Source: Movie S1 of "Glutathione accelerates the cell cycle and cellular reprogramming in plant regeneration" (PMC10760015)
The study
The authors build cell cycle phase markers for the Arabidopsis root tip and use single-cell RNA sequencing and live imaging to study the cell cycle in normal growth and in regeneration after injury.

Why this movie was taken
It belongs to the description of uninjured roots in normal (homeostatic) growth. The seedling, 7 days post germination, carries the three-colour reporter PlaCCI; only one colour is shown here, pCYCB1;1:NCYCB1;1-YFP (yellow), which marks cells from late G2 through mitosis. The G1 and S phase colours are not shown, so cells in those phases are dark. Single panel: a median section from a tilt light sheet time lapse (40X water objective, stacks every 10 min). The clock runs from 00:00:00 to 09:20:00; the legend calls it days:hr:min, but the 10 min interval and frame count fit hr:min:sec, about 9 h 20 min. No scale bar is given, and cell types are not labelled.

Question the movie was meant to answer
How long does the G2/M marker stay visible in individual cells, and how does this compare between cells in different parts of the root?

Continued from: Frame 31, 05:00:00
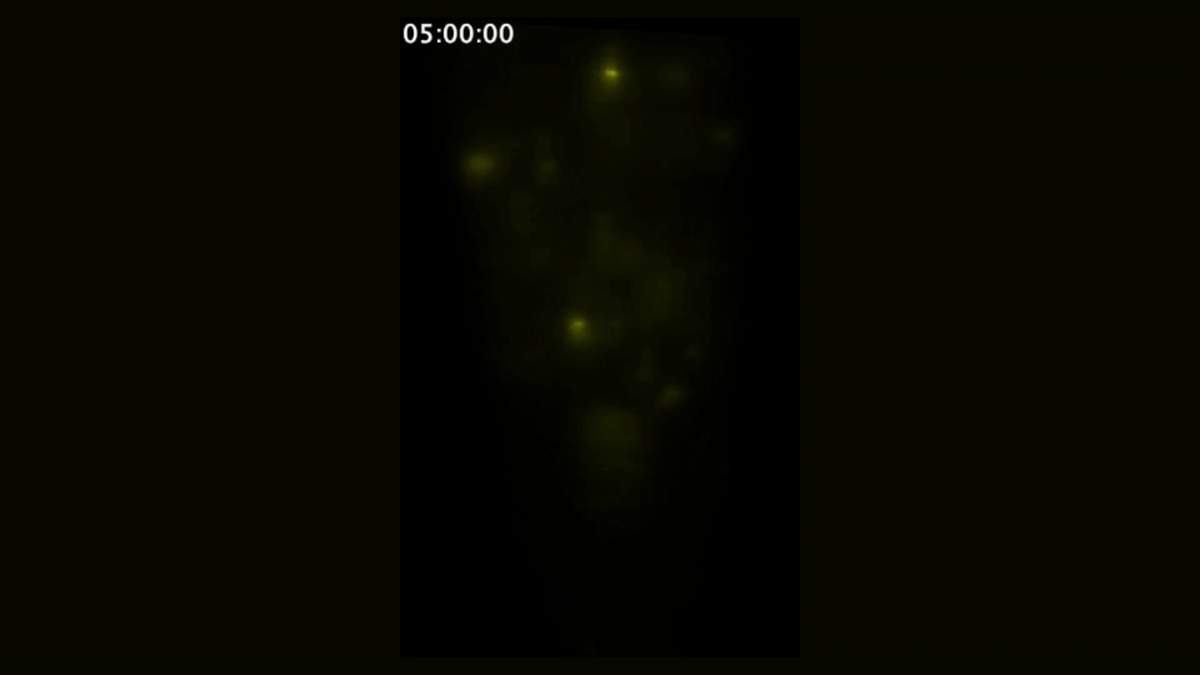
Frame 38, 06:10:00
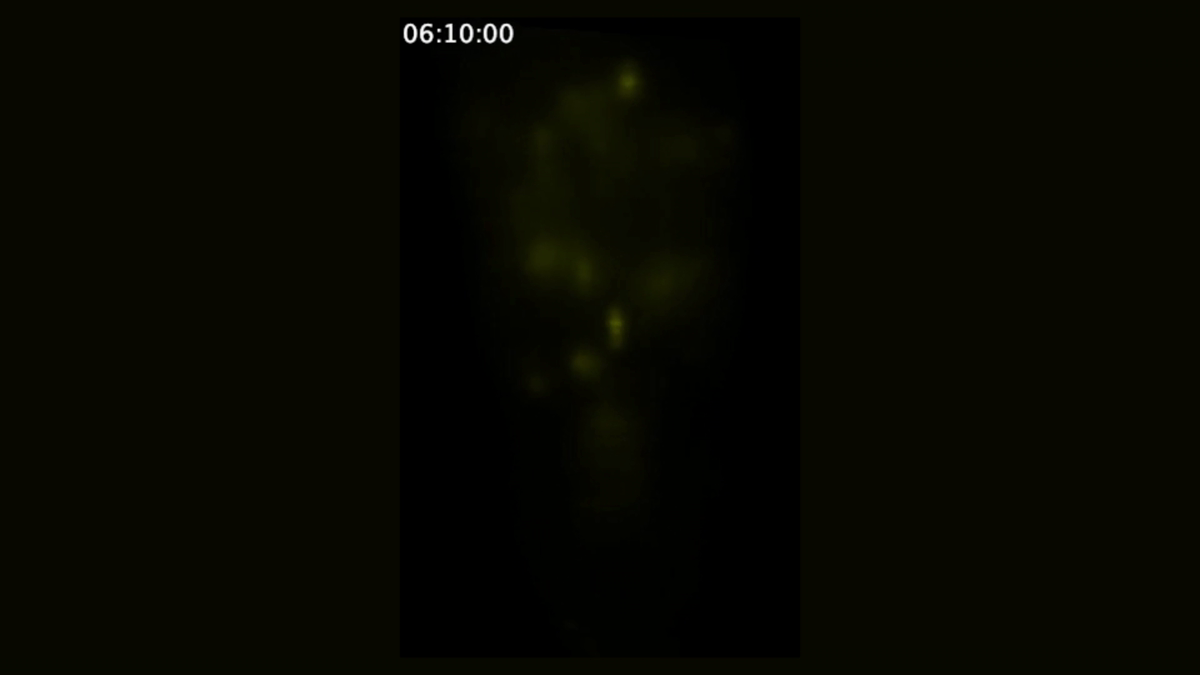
NCYCB1;1-YFP is again lost stepwise at mitotic exit, now in cells of several files. The upper central cell's bar is gone by 05:10. The slowly filling outer flank cell peaks at 05:20 and is dark by 05:30 without a sharp plate, which may have fallen between frames. Its inner neighbour, faint but already visible before 05:00, shows a weak transverse band from 05:10, condenses into an intense bar at 05:50 and keeps only a dim elongated body at 06:00, so its visible window is about 80 minutes, most of it very dim. A narrow central cell, faint from 05:10, forms a bar at 05:50 and loses it by 06:00.

The mid-root cell loses its compact core by 05:20. A broader signal then builds there and collapses by 06:00, probably from an overlapping or adjacent cell; the rounded patch below may be another.

Two small cells in nearby narrow files show bars side by side at 06:00, both already faint at 05:50. One is dark by 06:10, after only about 20–30 minutes of visibility, the short end of the range, although weak signal could hide an earlier onset. The other, first seen at about 05:30, keeps its bar, probably a plate, within a faint body.

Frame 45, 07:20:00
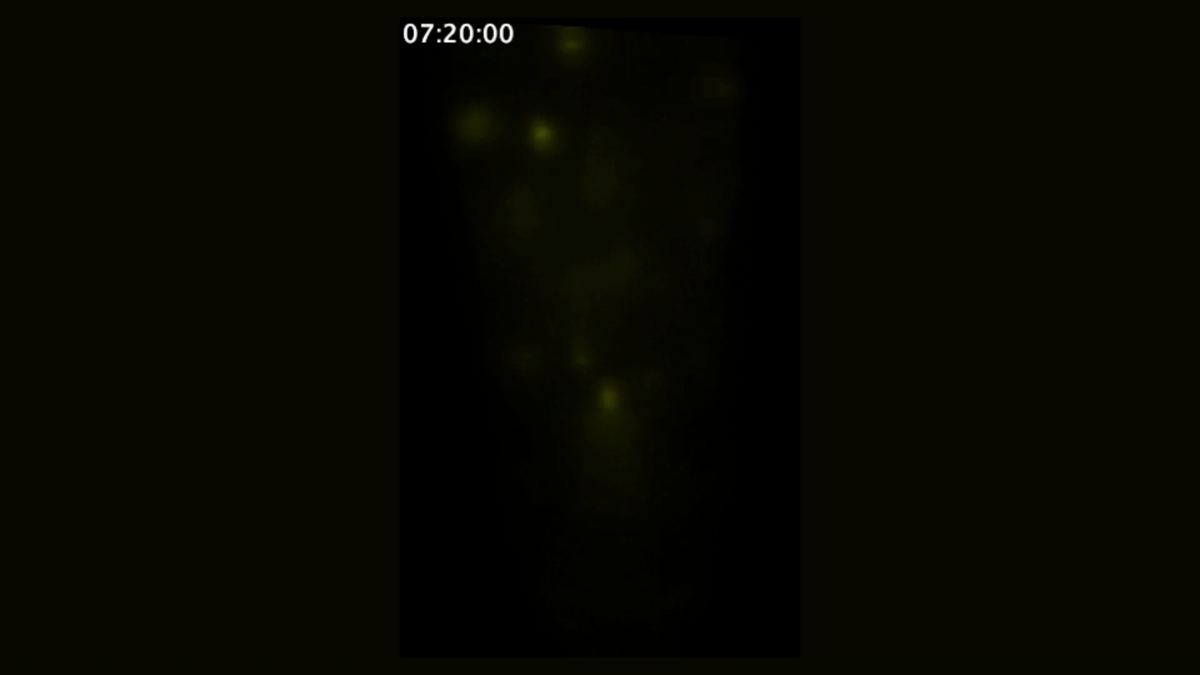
One narrow-file cell shows that the metaphase-like stage itself can vary in length. The cell that had a bar at 06:00 still holds it across a faint body at 06:30 and is dark by 06:40; only at 06:20 does the bar blur into a rounder mass. If it is one plate, traceable from 05:50, it persists for about 40 minutes, longer than the 10–20 minutes seen earlier, perhaps because slower chromosome attachment delays APC/C activation. The cell is labelled for about an hour in all.

The upper central cell loses its NCYCB1;1-YFP by 06:30, about 30 minutes after it appeared, and several mid-root cells fade by 06:40. Although many signals change together, the G1 and S-phase markers of what appears to be the same root (Movie S2) stay in place, so a sudden focal shift is unlikely. The diffuse signals can still belong to cells outside the section, so they do not count as individual exits.

New cells then fill the window. One at the shootward end forms a bar by 07:10 that dims by 07:20. An upper flank cell, faint for much of the interval, brightens sharply after 07:00 while its outer neighbour fills more gradually. A central cell near the tip accumulates reporter from about 06:40 without a clear plate.

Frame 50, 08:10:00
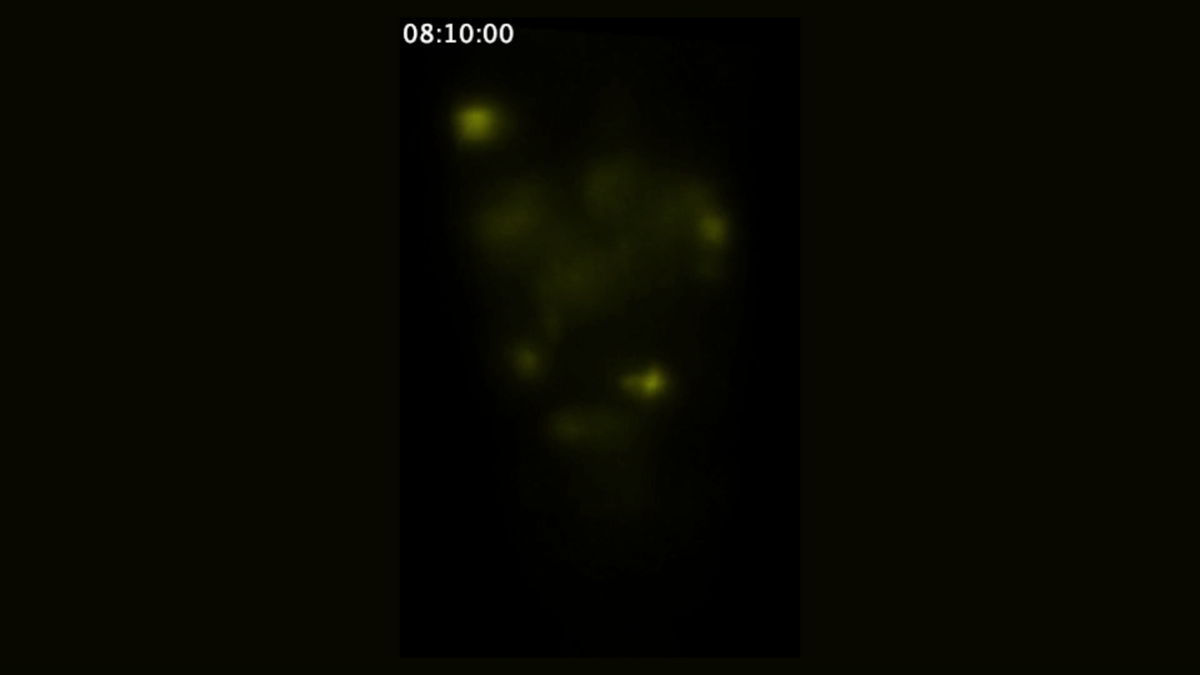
Neighbouring cells in the upper flank spend very different times in the marker window. The inner one, which had brightened sharply after 07:00, loses its NCYCB1;1-YFP by 07:30, and the shootward cell's fading bar disappears with it. The outer neighbour keeps accumulating reporter and is brightest at 08:10, still rounded, so it is probably in G2 or prophase. Its gain argues against a general focus loss and suggests that exit is timed within each cell.

The central near-tip cell contracts to a compact spot at 07:30–07:40 and is dark by 07:50, roughly an hour after it appeared, supporting anaphase exit. The opposite upper flank cell brightens until 07:50, dims at 08:00 and is gone by 08:10, after about 40–50 minutes without a visible plate.

New cells fill meanwhile. A near-tip flank cell, faint at 07:30, becomes intense and transversely extended by 08:10, perhaps a plate or two adjoining cells; a mid-root flank cell rises more gradually. The broad mid-root glow also strengthens, probably from out-of-plane cells, so it cannot be counted as individual entries.

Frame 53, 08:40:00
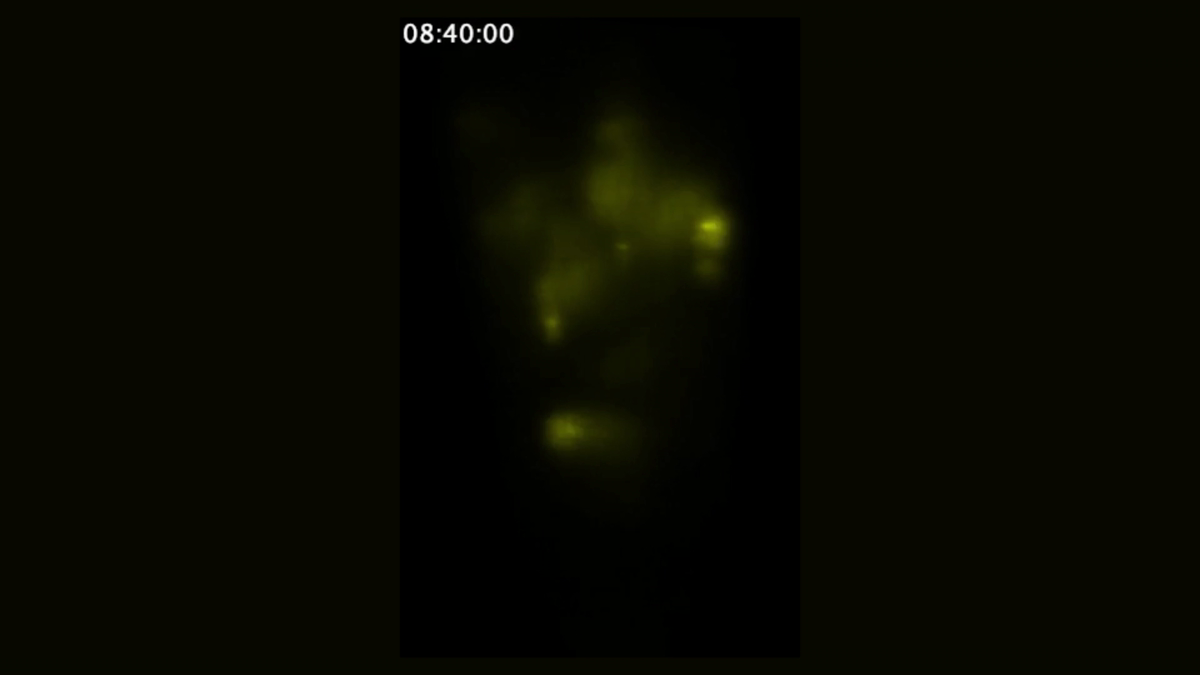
Another round of mitotic exits occurs while neighbouring cells reach metaphase, again without synchrony. The outer upper flank cell, filling since about 07:00, is brightest at 08:30 and almost dark at 08:40. That gives roughly 90 minutes of gradual NCYCB1;1-YFP gain, then loss within 10 minutes, fitting APC/C-driven destruction; any plate fell between frames. The near-tip flank cell contracts to one intense spot at 08:20 and is dark by 08:30, after only about 50 minutes. Its earlier transverse extension was therefore probably not a stable plate. A smaller flank cell on the opposite side brightens until 08:30, then disappears.

Signals elsewhere rise as these vanish, arguing against a general focus loss. The mid-root flank cell forms a sharp transverse bar across a dimmer body at 08:40, probably a metaphase plate after its slow filling. A narrow central cell, faintly elongated at 08:30, shows a tiny bar too, and another narrow cell brightens. The tip-most cell gains signal without a clear plate.

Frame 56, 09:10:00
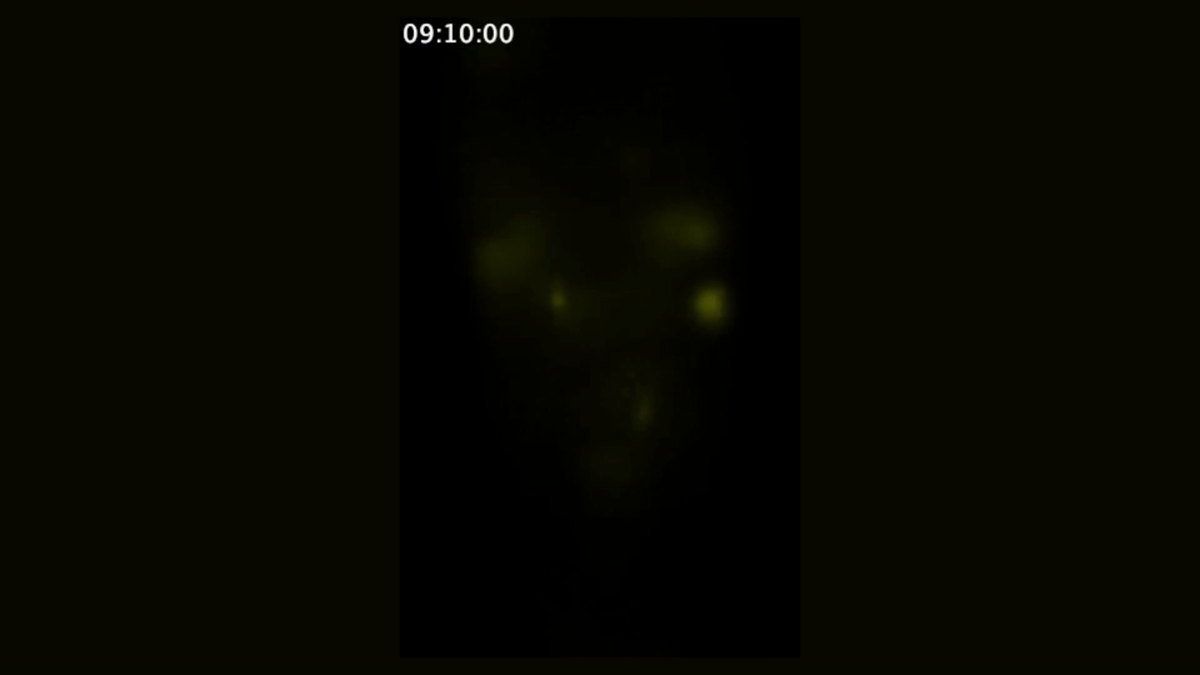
The barred mid-root flank cell leaves the marker window as expected for metaphase followed by APC/C-driven destruction: its NCYCB1;1-YFP is gone by 08:50, about 60–70 minutes after the cell became visible near 07:40, and its plate-like stage lasted no more than about 20 minutes. The narrow cell with the tiny bar is also dark by 08:50. The tip-most cell loses its intense signal in the same interval without a clear plate; the dim transverse patch left there may be its neighbour. These three losses come before the tissue moves, so they are probably real mitotic exits.

The cell directly below the barred one, faint at 08:40, instead gains signal through 09:00 and remains rounded at 09:10, probably in G2 or prophase. Adjacent cells in what looks like one file therefore stay out of step.

After 08:50 the whole root slides steadily toward its tip and dims. The G1 and S-phase markers of what appears to be the same root (Movie S2) do the same, as expected if the growing root is escaping the tracked field. Losses from 09:00 on therefore no longer count as mitotic exit. A faint elongated cell that appears centrally near the tip at 09:00 may be entering late G2 or may have been carried into the section, and the small narrow-file spot at 09:00 is probably a different cell from the earlier one.

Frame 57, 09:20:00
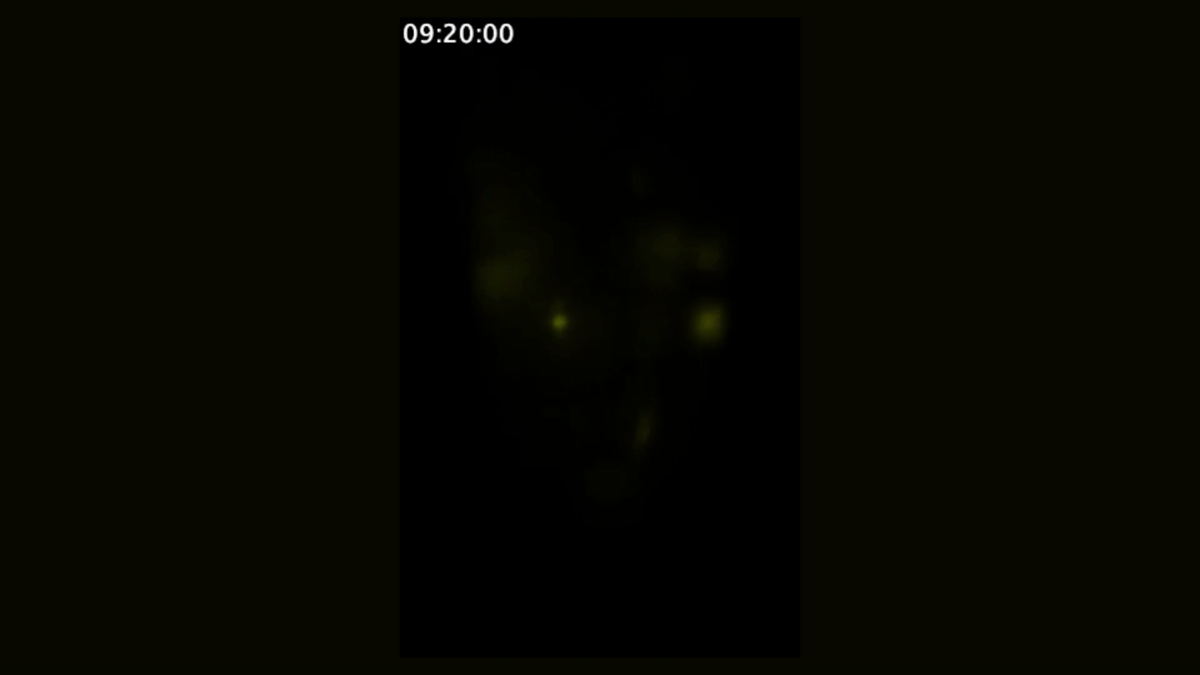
The narrow inner cell is probably moving into metaphase as the root slips out of the imaged section: its faint, elongated NCYCB1;1-YFP signal at 09:10 gathers into a brighter, compact spot, with only a weak trace of the cell body above it. This resembles the condensed stage that preceded loss in other cells. It brightens while the rest of the root fades, so general signal loss cannot explain it, although the movement could have brought the cell into better focus.

The whole root keeps sliding toward its tip and dimming, so the other losses say little about the cycle. The rounded flank cell dims along with the tissue but keeps its signal, without the near-complete loss seen at mitotic exit, so it is probably still in G2 or prophase. The diffuse signal above it weakens into two patches, probably separate cells, and the elongated central cell near the tip persists. These cells' durations are cut off by the root's movement.

Across the movie so far, visible windows ranged from about 20–30 minutes to about 160. The longest were in broad flank cells, including one near the tip, and most narrow-file cells were short, but faint onset and unlabelled cell types prevent a firm regional conclusion.

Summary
The root meristem renews itself through cells that divide out of step. Each builds up NCYCB1;1-YFP in late G2 and destroys it during mitosis, a loss known from other work to depend on APC/C and the proteasome. At 00:00 only scattered cells were labelled, one with a probable metaphase plate that was gone by 00:10. The same sequence recurred throughout: gradual filling, often condensation into a transverse bar, then loss within about 10–20 minutes. Bright flank cells cleared at 01:30–01:40, 02:30 and 03:20, and two narrow-file cells with bars at 01:50 were nearly dark by 02:10. Exits sometimes clustered, as at 03:20–03:30 and 04:20–04:30, but neighbours kept filling, so synchrony is unlikely. A slowly filling upper flank cell peaked at 08:30 and was almost dark at 08:40. From 09:00 the whole root slid toward its tip and faded; at 09:20 a narrow cell was condensing while a rounded flank cell remained labelled, and by 09:40 the section was empty because the root had left it. Separating chromosomes were never clearly resolved, so anaphase is inferred from the loss.

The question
The movie answers partly. Marker visibility ranged from about 20–30 minutes to about 160. The longest was a mid-flank cell (about 00:30–03:10). Other broad flank cells lasted at least 100 and probably over 140 minutes (to 02:20), about 130 (00:00–02:10), about 140 near the tip (00:30–02:50), and about 80–90 (07:10–08:30, 07:00–08:30). Narrow-file cells were mostly visible for 20–60 minutes (00:20–01:00, 05:10–05:50, 05:30–06:30), one for about 80. Near-tip cells spanned both ranges, from 30–50 minutes (02:40–03:20, 03:20–04:00) to 140. Duration therefore varies even between neighbours, and it follows broad flank against narrow file better than distance from the tip. When each window is counted only above a fifth of that cell's own peak, it is about 30–160 minutes in the flank cells and about 20–70 in the narrow files, so brightness alone does not make the difference, but the groups overlap. Weak signal hides onset, saturation hides some peaks, some windows are cut off, and cell types are unlabelled.

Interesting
1. In several cells, reporter on the bar disappeared before the faint cell body cleared (01:50–02:10, 04:10–04:30, 05:50–06:00). At the outer edge the bar fell to about a sixth while the body kept over half its signal. Human cyclin B1 likewise leaves chromosomes and spindle before the cytoplasm, through local APC/C-dependent destruction [PMC11445581]. Moderately sure; release from chromosomes without destruction could mimic it. Imaging with histone and microtubule markers every minute, alongside a destruction-box mutant, would test this.

2. Bar duration varied from about 10–20 minutes to about 40 (05:50–06:30). Slower chromosome attachment could delay APC/C activation through the spindle checkpoint. Low confidence, from one long example at 10-minute sampling that blurred at 06:20. Faster imaging of checkpoint mutants or with mild microtubule drugs would test it.

3. The brightest cells came early: several saturated before 03:00, while peaks at 08:20–08:40 reached only about two-thirds to three-quarters of full scale. The G1 marker of what appears to be the same root (Movie S2) fell by about a third by 08:30, so a loss shared by the markers, such as slow drift out of the light sheet or bleaching, probably contributes; tests with the same reporter and sheet system found no bleaching [PMC12183276]. The final collapse after 08:50 is the root moving away. Light stress lowering G2/M entry is therefore unsupported, though not excluded. Varying light dose, adding a constitutive fluorophore and counting labelled cells in whole stacks would separate these.

